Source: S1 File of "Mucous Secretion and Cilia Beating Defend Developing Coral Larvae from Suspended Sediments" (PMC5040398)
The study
The authors expose embryos and larvae of reef corals (Acropora millepora, A. tenuis, Pocillopora acuta) to siliciclastic or carbonate sediment kept in suspension on rollers, then assess survival, appearance and later metamorphosis. Some animals are transferred to sediment-free filtered seawater and followed.

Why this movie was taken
To record a live A. millepora larva within a casing of sediment grains and what the authors interpret as mucus, which they call a cocoon. It appears to be colour light microscopy on a dark background, single panel, with no fluorescent marker. Casing colour reflects the sediment used; siliciclastic sediment is orange in this paper, so the orange casing here suggests that type, but the caption does not say. Sediment concentration, exact age, frame interval, playback speed and scale are not given. No clock or scale bar is visible in the first and last frames.

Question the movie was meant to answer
What, if anything, do the larva and its casing do over the recording?

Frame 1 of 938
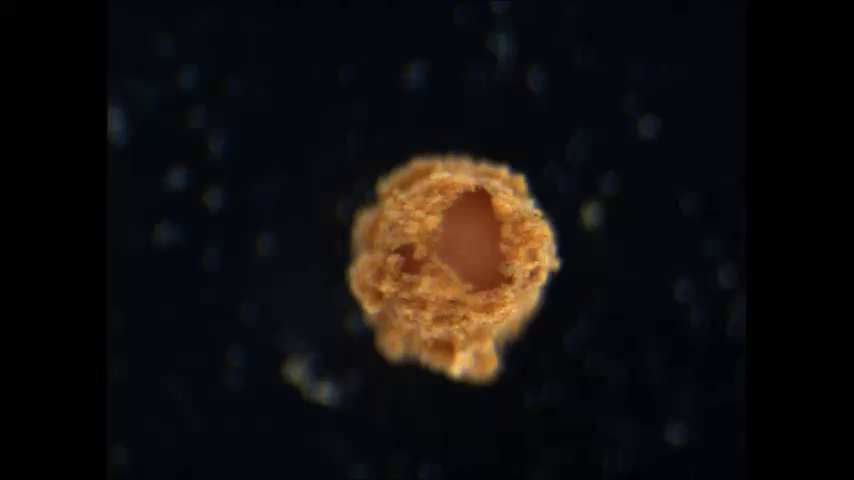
The larva sits largely enclosed in a thick, clumped shell of sediment grains, with part of its body exposed through one large opening and probably a second, smaller gap. In *Acropora*, the embryo develops into a planula with an outer ciliated ectoderm, which includes mucus-secreting gland cells, around an inner endoderm stocked with maternal lipid. The planula does not need to feed at first; its beating cilia propel and spin it, and later it searches for a place to settle. In corals generally, mucus traps particles and cilia help move them off the surface. Here mucus has probably bound grains into a coherent casing, although sticking among the grains themselves could contribute, and the mucus cannot be identified in this image.

The exposed larval surface looks smooth, continuous and almost free of grains, so the epithelium appears intact there and the sediment seems to form a shell around it rather than being embedded in it. The rim stands proud of the body, which suggests some space between them. A single frame cannot show ciliary beating or movement. The recording can test whether the larva turns inside its casing, carries the casing with it, or works its way out, and whether the shell holds together.

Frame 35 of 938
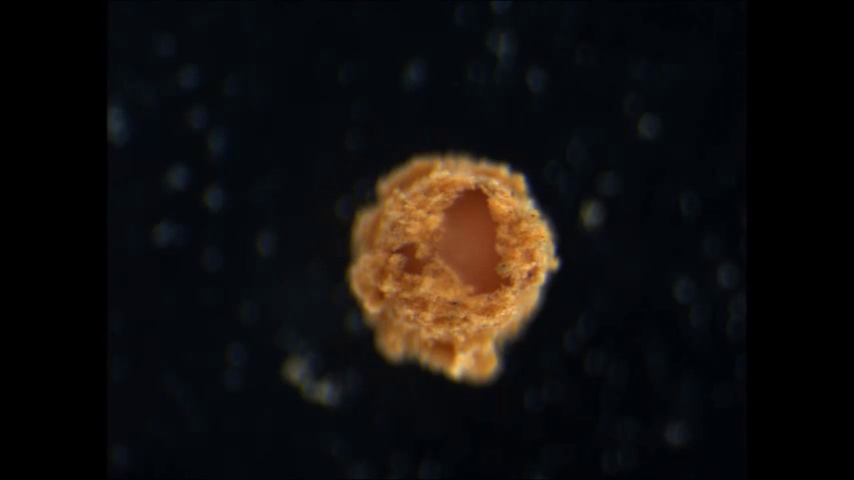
The larva is probably already turning inside its casing, and the casing yields as it does so. The rim on the side away from the smaller gap moves inward and narrows the main opening, while the outer outline and the projecting clump hold their positions. The near wall is therefore flexing locally and the casing is not being carried along. Grains move with the rim and none visibly fall away, as expected if a pliable material such as mucus links them, though the material itself remains unseen.

A broad, faint pale patch on the exposed ectoderm slides toward the grain bridge between the two gaps and starts to pass under its rim. Skin that moves relative to the opening suggests that the body slips beneath the shell, most simply by rotating, with ectodermal cilia the likely drive although they are too fine to resolve. One drifting, diffuse patch over a short interval could also be a change in shading as the rim moves, so a full turn is not yet shown. The larva has not begun to emerge.

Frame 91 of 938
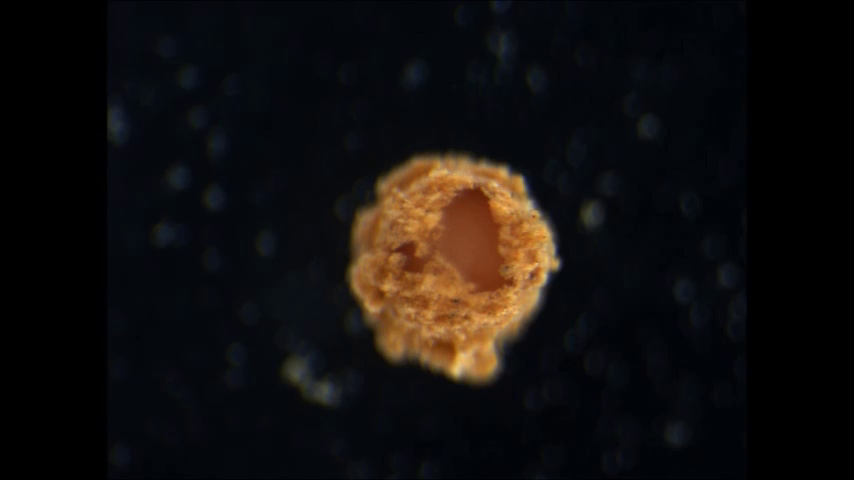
The larva remains enclosed and keeps pressing on its casing, but the place that gives way shifts along the wall. The lower rim creeps up over the body and the lower part of the side rim moves outward, while the upper part of that rim stays drawn in. Such a staggered response fits a body that slides or turns past the wall better than one that simply swells or shrinks, which would move all parts together. The outer outline and projecting clump stay in place, so the shell itself does not turn.

The broad pale patch that drifted toward the bridge has gone under that rim, leaving the ectoderm more uniform, and a fainter mark becomes visible low in the opening. New skin is therefore probably being brought into view, though the marks are too weak in this interval to follow one by one. The smooth, nearly grain-free surface is consistent with a body free to slide inside its shell. It shows no progress towards emerging.

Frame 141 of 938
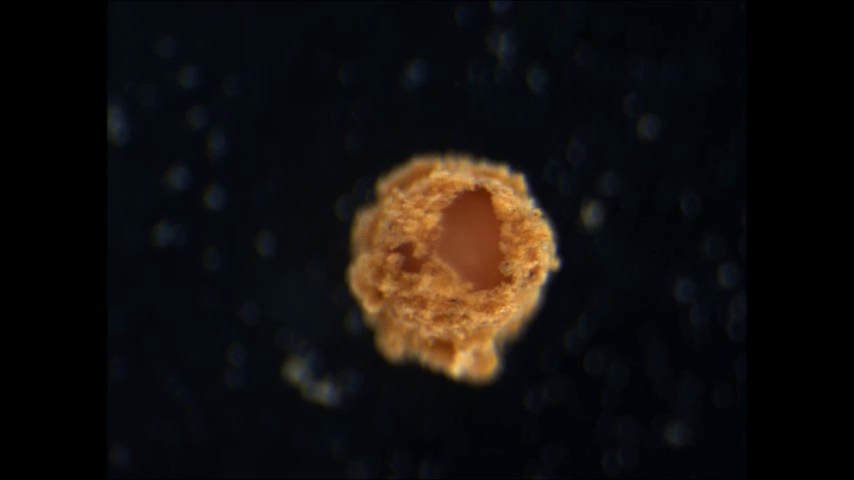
The larva pushes the side wall outward, and the main opening of its casing becomes wider and shorter. The outward bulge reaches the lower part of the side rim first, then its middle, then its upper part, so it travels up the wall. The lower rim stands highest over the body late in the interval and only then starts to ease back. The outer outline and projecting clump stay in place.

On the exposed ectoderm, a small pale mark moves along the lower rim toward the side wall. Skin and bulge thus travel the same way round the opening, which suggests that one rotating, slightly uneven body causes both. Slow contraction passing around the body could also move a bulge, but would not by itself carry the skin along. Cilia are the probable motor because they propel and rotate coral planulae in open water (PMC13245902), though none is resolved here. Grains remain linked, and the larva has not begun to emerge.

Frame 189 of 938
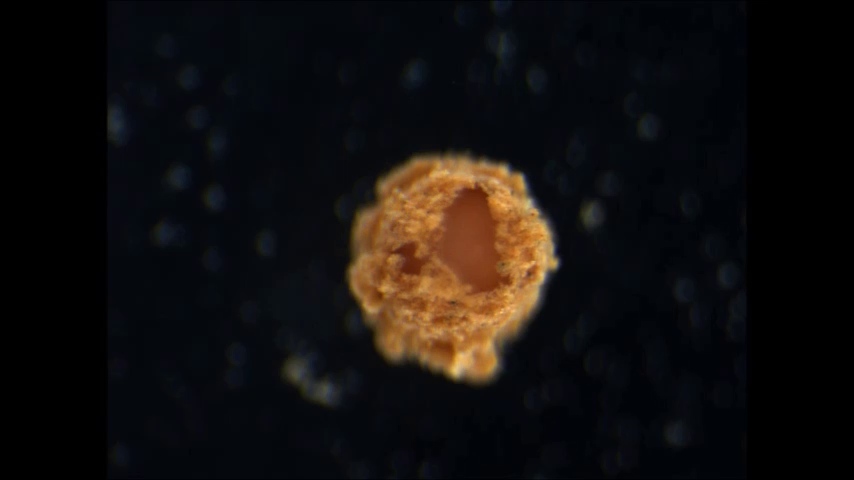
The larva carries on turning, and the wall that it had pushed outward now recoils. The whole side rim away from the smaller gap moves inward while the lower rim draws back, so the main opening becomes narrower and longer, much as at frame 35. Its width falls by nearly a tenth. The outer outline and projecting clump stay put and the grains remain linked. The shell therefore springs back once the widest part of the body has moved past, as an elastic, probably mucus-bound wall would.

The small pale mark on the ectoderm leaves the lower rim and climbs toward the side wall, continuing around the opening in the direction it was already travelling. This steady path across the opening strengthens the case for rotation beneath the shell, about an axis pointing roughly toward us, because simple pressing would not carry skin along a curved route. The exposed surface remains smooth and does not bulge through the opening, so there is still no sign of emergence.

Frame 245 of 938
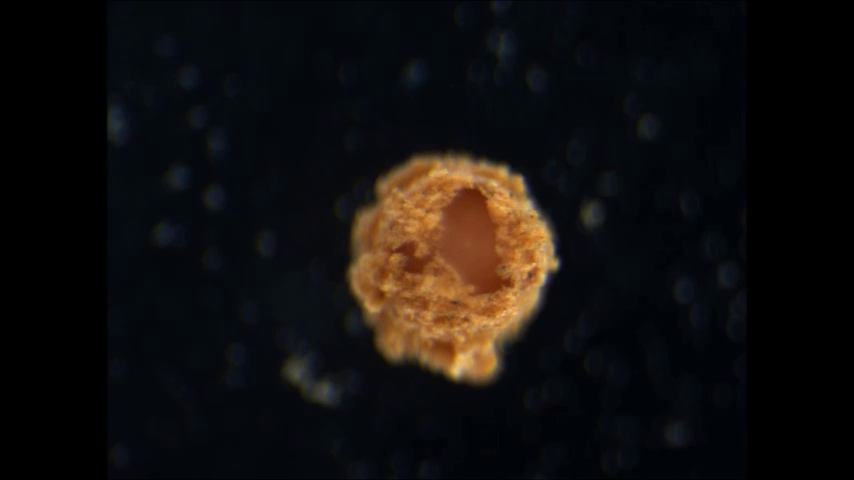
The larva continues to turn, and the narrow state of its casing now passes along the side wall. The lower part of that rim reaches its most inward position first and already eases outward, the middle follows, and the upper part is the last to come in. The grains of the side wall also slide downward, while those of the lower rim are dragged toward the side wall. Movement along the rim, as well as across it, is what a rotating body would produce by rubbing and pressing against a pliable shell. The outer outline and projecting clump hold almost still.

The small pale mark on the ectoderm moves away from the side wall to the middle of the opening, and a broader pale patch comes into view beside that wall. Different skin is thus being brought into the opening. Both marks are faint, but they move together and in the same sense as before, so rotation is now the best reading. No grains break away, the bridge between the gaps holds, and the body does not bulge outward.

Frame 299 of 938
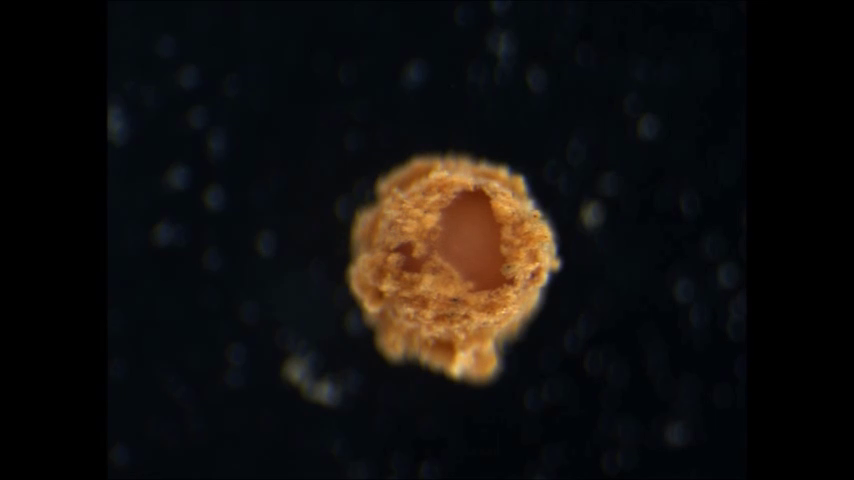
The larva pushes the side wall out again, and the main opening becomes wider and shorter for the second time since the start. The side rim away from the smaller gap moves outward, with a slight shift of the nearby outer edge, while the lower rim creeps back over the body and the bridge edge moves outward on the opposite side. Two facing walls give way together, as they would if a body with an oval outline swung its long diameter across the opening. The projecting clump stays put, so the casing deforms without being carried along.

The pale skin marks show the turning directly. The small mark crosses from the middle of the opening to the bridge side, while the broad patch follows from the side wall to the upper middle. Passive relaxation cannot explain skin moving round the opening in this way. Cilia are the probable drive, though unseen. The linked grains stretch and shift without visibly detaching, the bridge survives, and the larva has not begun to emerge.

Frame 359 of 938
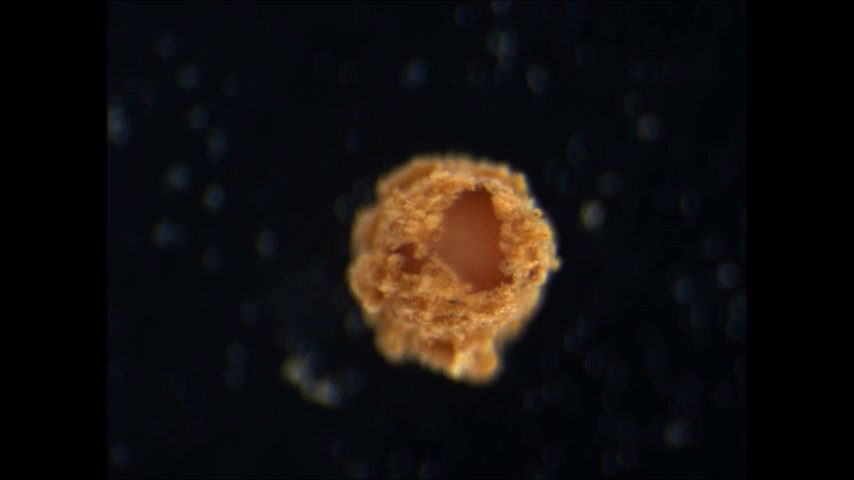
The larva completes its first full turn inside the casing. The broad pale patch moves on from the upper middle of the opening to the bridge side, and by about frame 350 the ectoderm shows nearly the same pattern of pale marks as near the start. The skin has therefore come round once in roughly 340 frames, running from the lower rim to the side wall, then the upper rim and the bridge.

The wall widened twice during that one turn. A body with an oval outline explains this, because each end of its long diameter presses the same wall once per turn, like a two-lobed cam. The outward bulge again travels up the side wall: its lower part is already moving inward while its upper part still moves out. The lower rim draws back as the bulge leaves it. Slow contraction would have to stay in step with the turning skin to give the same result, so it is the less likely cause. The projecting clump and bridge stay essentially fixed, the grains remain linked, and the larva does not protrude.

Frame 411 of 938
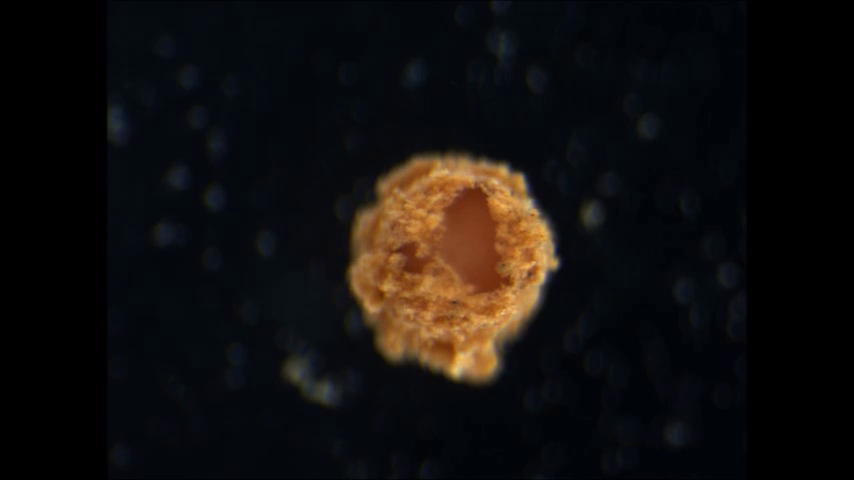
The larva keeps turning in the same direction, and the side wall away from the smaller gap recoils inward as the long diameter of the body swings past it. The main opening returns to its narrow form. The lower rim draws back furthest before the end of the interval and then starts to creep up again, while the nearby outer edge follows the side rim by a sliver. The projecting clump and far side stay fixed, so the body rotates and the casing does not turn with it.

The broad pale patch on the ectoderm reaches the bridge-side rim and disappears beneath it, much as it did soon after the start. This repeat, a turn later, confirms that the patch belongs to the skin: a reflection shaped by the moving rim would recur at every widening. The wall's prompt recoil suggests an elastic, perhaps mucus-bound sheet with little friction against the ectoderm. The bridge holds and the body does not protrude.

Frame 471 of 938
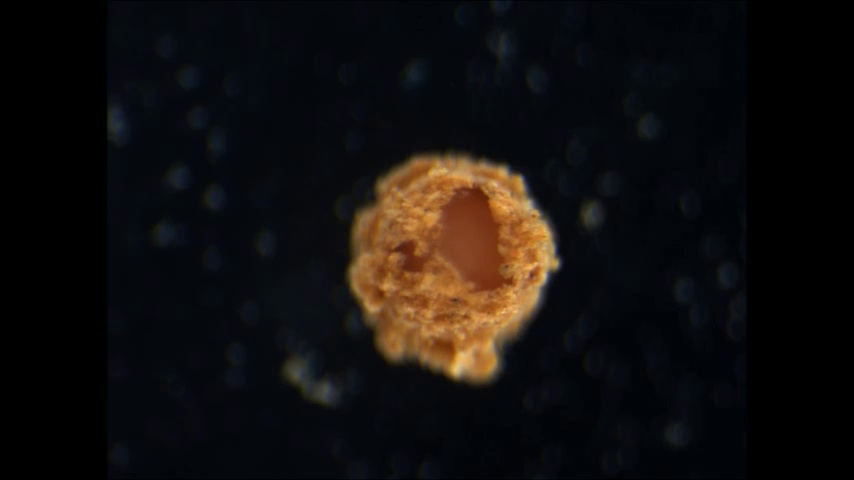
The larva, now in its second turn, begins to push the casing open for the third time. The lower part of the side rim moves outward and the lower rim creeps up over the body, while the upper part of the side rim is still close to its innermost position. The bulge thus enters this wall from below, as in the earlier cycles. The outer outline and projecting clump stay put, and loose particles around the casing do not drift, so water movement is an unlikely cause, although those particles may be resting on the dish.

The skin now passing through the opening carries few strong marks, as it did one turn earlier. A pale fleck appears under the upper rim as that rim draws back, and then stays in place while the faint skin pattern moves. It is therefore probably a grain or fold of the casing rather than part of the turning ectoderm. The grain bridge holds and the body does not protrude.

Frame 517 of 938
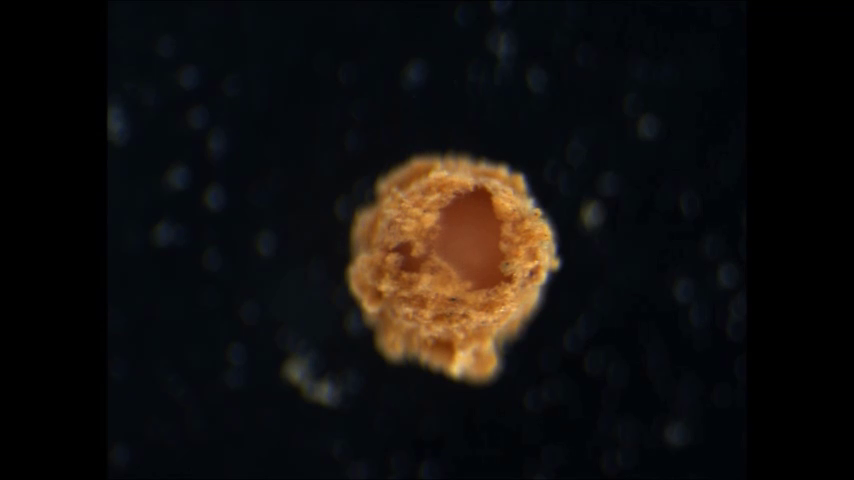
The larva brings the long diameter of its body fully across the main opening, and the sideways opening of its casing reaches its third peak. The bulge climbs the side wall: the lower part of the rim passes its outermost position and eases in, the middle reaches its peak near the end of the interval, and the upper part is still moving out. Meanwhile the upper rim on the bridge side settles lower over the body and the bridge edge is pushed outward, so the opening becomes broad across the middle and more peaked at the top. Opposite walls move apart together, which again fits an oval body turning beneath them. The projecting clump and outer outline hold.

A small pale mark on the ectoderm travels along the lower rim toward the side wall, repeating the path seen about one turn earlier around frame 121. The fleck near the upper rim keeps its place as the skin turns. The grain bridge holds, and the larva does not protrude.

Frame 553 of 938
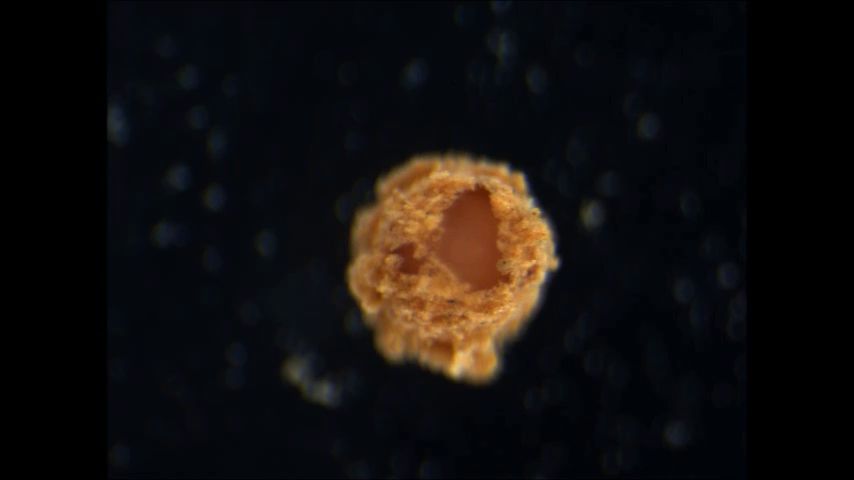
The larva turns on, and its casing swings from the broad shape of the last interval towards the narrower one. The middle and lower parts of the side rim away from the smaller gap move inward, while the lower rim along the grain bridge draws back and exposes a strip of ectoderm. The upper part of the side rim lags, because the bulge has only just passed it. The bridge edge, pushed outward before, also returns.

The walls move in this fixed order each time, so the shell acts as an elastic sheet that rides over the oval body and recovers behind it. The small pale mark on the ectoderm leaves the lower rim and moves up toward the side wall, along the route it took in the previous turn. That match rules against a body that rocks back and forth or settles, since rocking would send the mark back the way it came. The bridge has bent and recovered before, so this is not a breach, and the larva does not protrude.

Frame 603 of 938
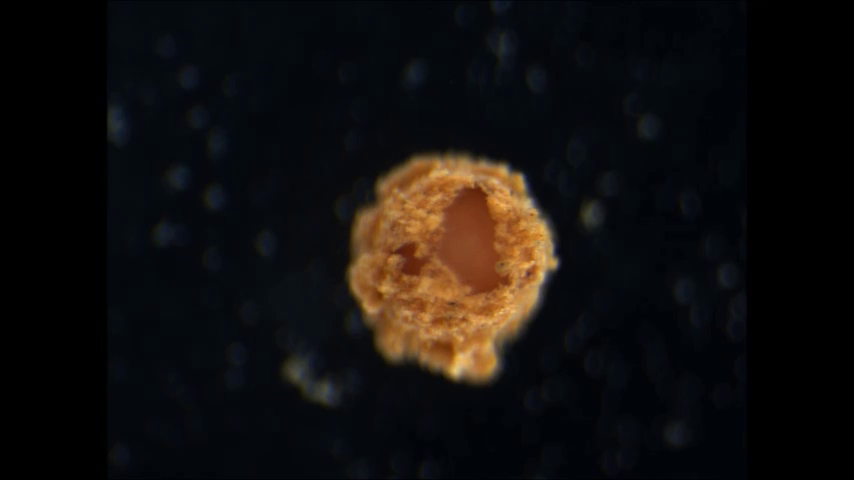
The larva keeps turning, a little more slowly than in its first turn, and the narrowing of its casing continues. The side rim away from the smaller gap moves further inward, now most clearly along its upper half, and the lower rim draws back to about its furthest position, so the exposed ectoderm becomes a longer, narrower strip. The lower corner of the side rim stops moving in before the rest, which is the front of the next bulge approaching from below. A dark crevice between grains on the side wall also opens, suggesting that grains part slightly as the wall bends without coming loose.

The small pale mark climbs along the side-wall edge of the opening, where the same mark was seen about 395 frames earlier. The first recurrence of the skin pattern took about 340 frames, so the rotation has slowed. The top of the opening becomes rounder as the upper rim recovers. The bridge holds, the outer outline stays fixed, and the larva does not emerge.

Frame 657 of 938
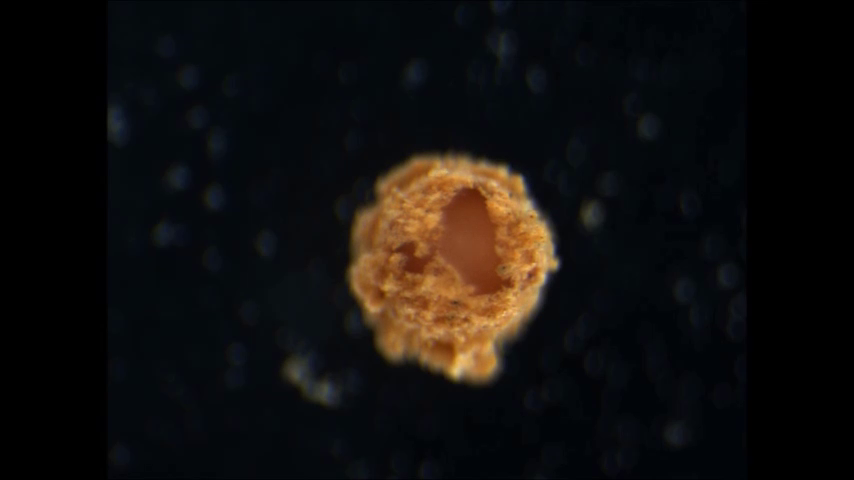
The larva continues to turn, although the width of the main opening hardly changes, because the casing is passing through its narrowest phase. The upper part of the side rim still moves inward while its lower corner already moves out. Grains of the side wall slide downward, and those of the lower rim are dragged toward the side wall by more than the rims moved across the body in most earlier intervals. Much of the movement is now along the rim, which is easily mistaken for rest. The same sliding accompanied the narrow phase around frames 189 to 245.

The skin supports this. The small pale mark moves from the side wall through the middle of the opening, and the broad patch begins to appear beside the side wall, as it did one turn earlier. The body therefore has not paused; its short diameter is simply swinging across the opening. The bridge between the gaps is intact, no grains come loose, and the larva does not emerge.

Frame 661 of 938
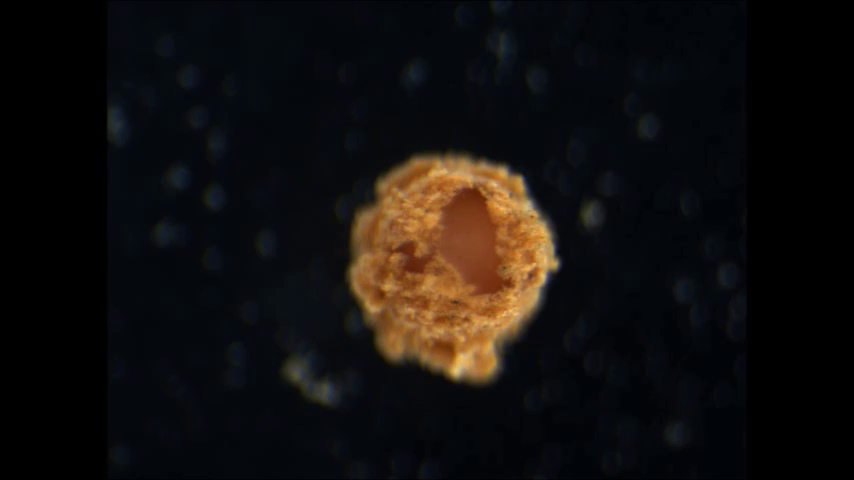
The larva and its casing do not visibly change over this very short interval. Only four frames have passed, and the larva has been turning by about one degree per frame or less, so a shift of a few degrees would be too small to see by eye. The rims, the bridge beside the smaller gap and the projecting clump keep their places, and the pale marks lie where they were at frame 657.

The stillness rules out a sudden twitch or a rapid spin of the casing at this moment. It does not show that the rotation has stopped, and says nothing about the beat of the cilia, which are too fine to resolve here. The larva has not begun to emerge.

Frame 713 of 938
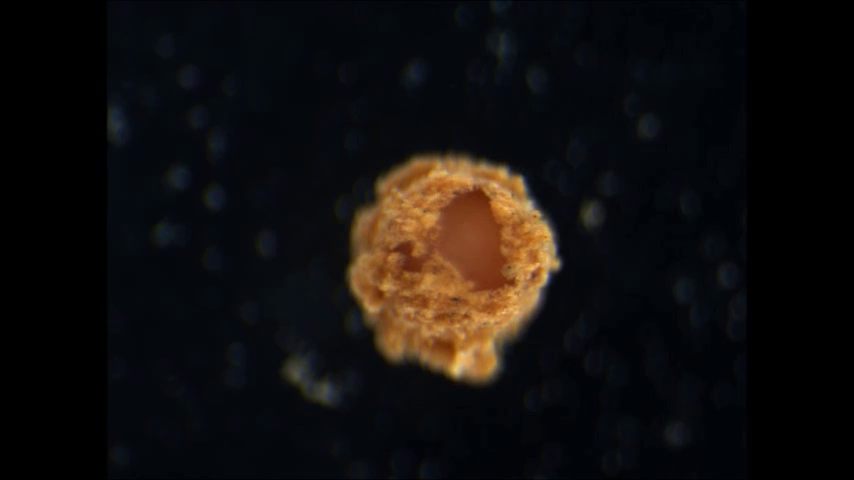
The larva swings its long diameter back across the opening, and its casing widens for the fourth time in this recording. The side rim away from the smaller gap moves gradually outward, carrying its grains with it, with its lower part furthest ahead. The lower rim creeps up over the body and the bridge edge is pushed outward on the far side, so the exposed ectoderm becomes broader and slightly shorter. The outer outline and projecting clump stay put, so the inner wall bends and the casing is not carried along.

The broad pale patch on the ectoderm moves from beside the side wall into the middle of the opening, as it did in the previous turn, so the widening again keeps step with the turning skin. Rotation of an oval body, probably driven by cilia, explains the bulge and the skin together; contraction need not be invoked, though it is not excluded as a contributor. The grains remain linked, the bridge holds, and the body does not protrude.

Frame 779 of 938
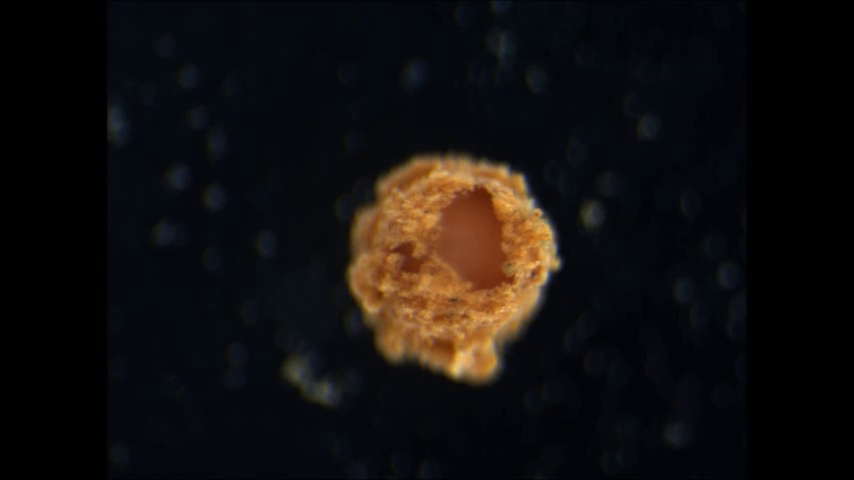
The larva turns at its slowest so far, and its casing lingers in the wide state. The bulge needs about twice as long as in earlier cycles to pass from the lower to the middle part of the side rim away from the smaller gap. The middle and upper parts edge outward while the lower corner starts to come in, and the lower rim draws back moderately. The outer outline and projecting clump keep their places.

The broad pale patch on the ectoderm still moves, from the middle of the opening toward the upper part of the bridge side, so the rotation has slowed rather than stopped. Coral larvae can slow or halt their cilia, for example when light dims (PMC13245902), and a weaker beat would give this result. Greater friction where the long diameter jams against the shell is an equally good guess, since the slowdown comes while the wall is most stretched. The surface is still smooth, the bridge holds, and the larva shows no progress towards emerging.

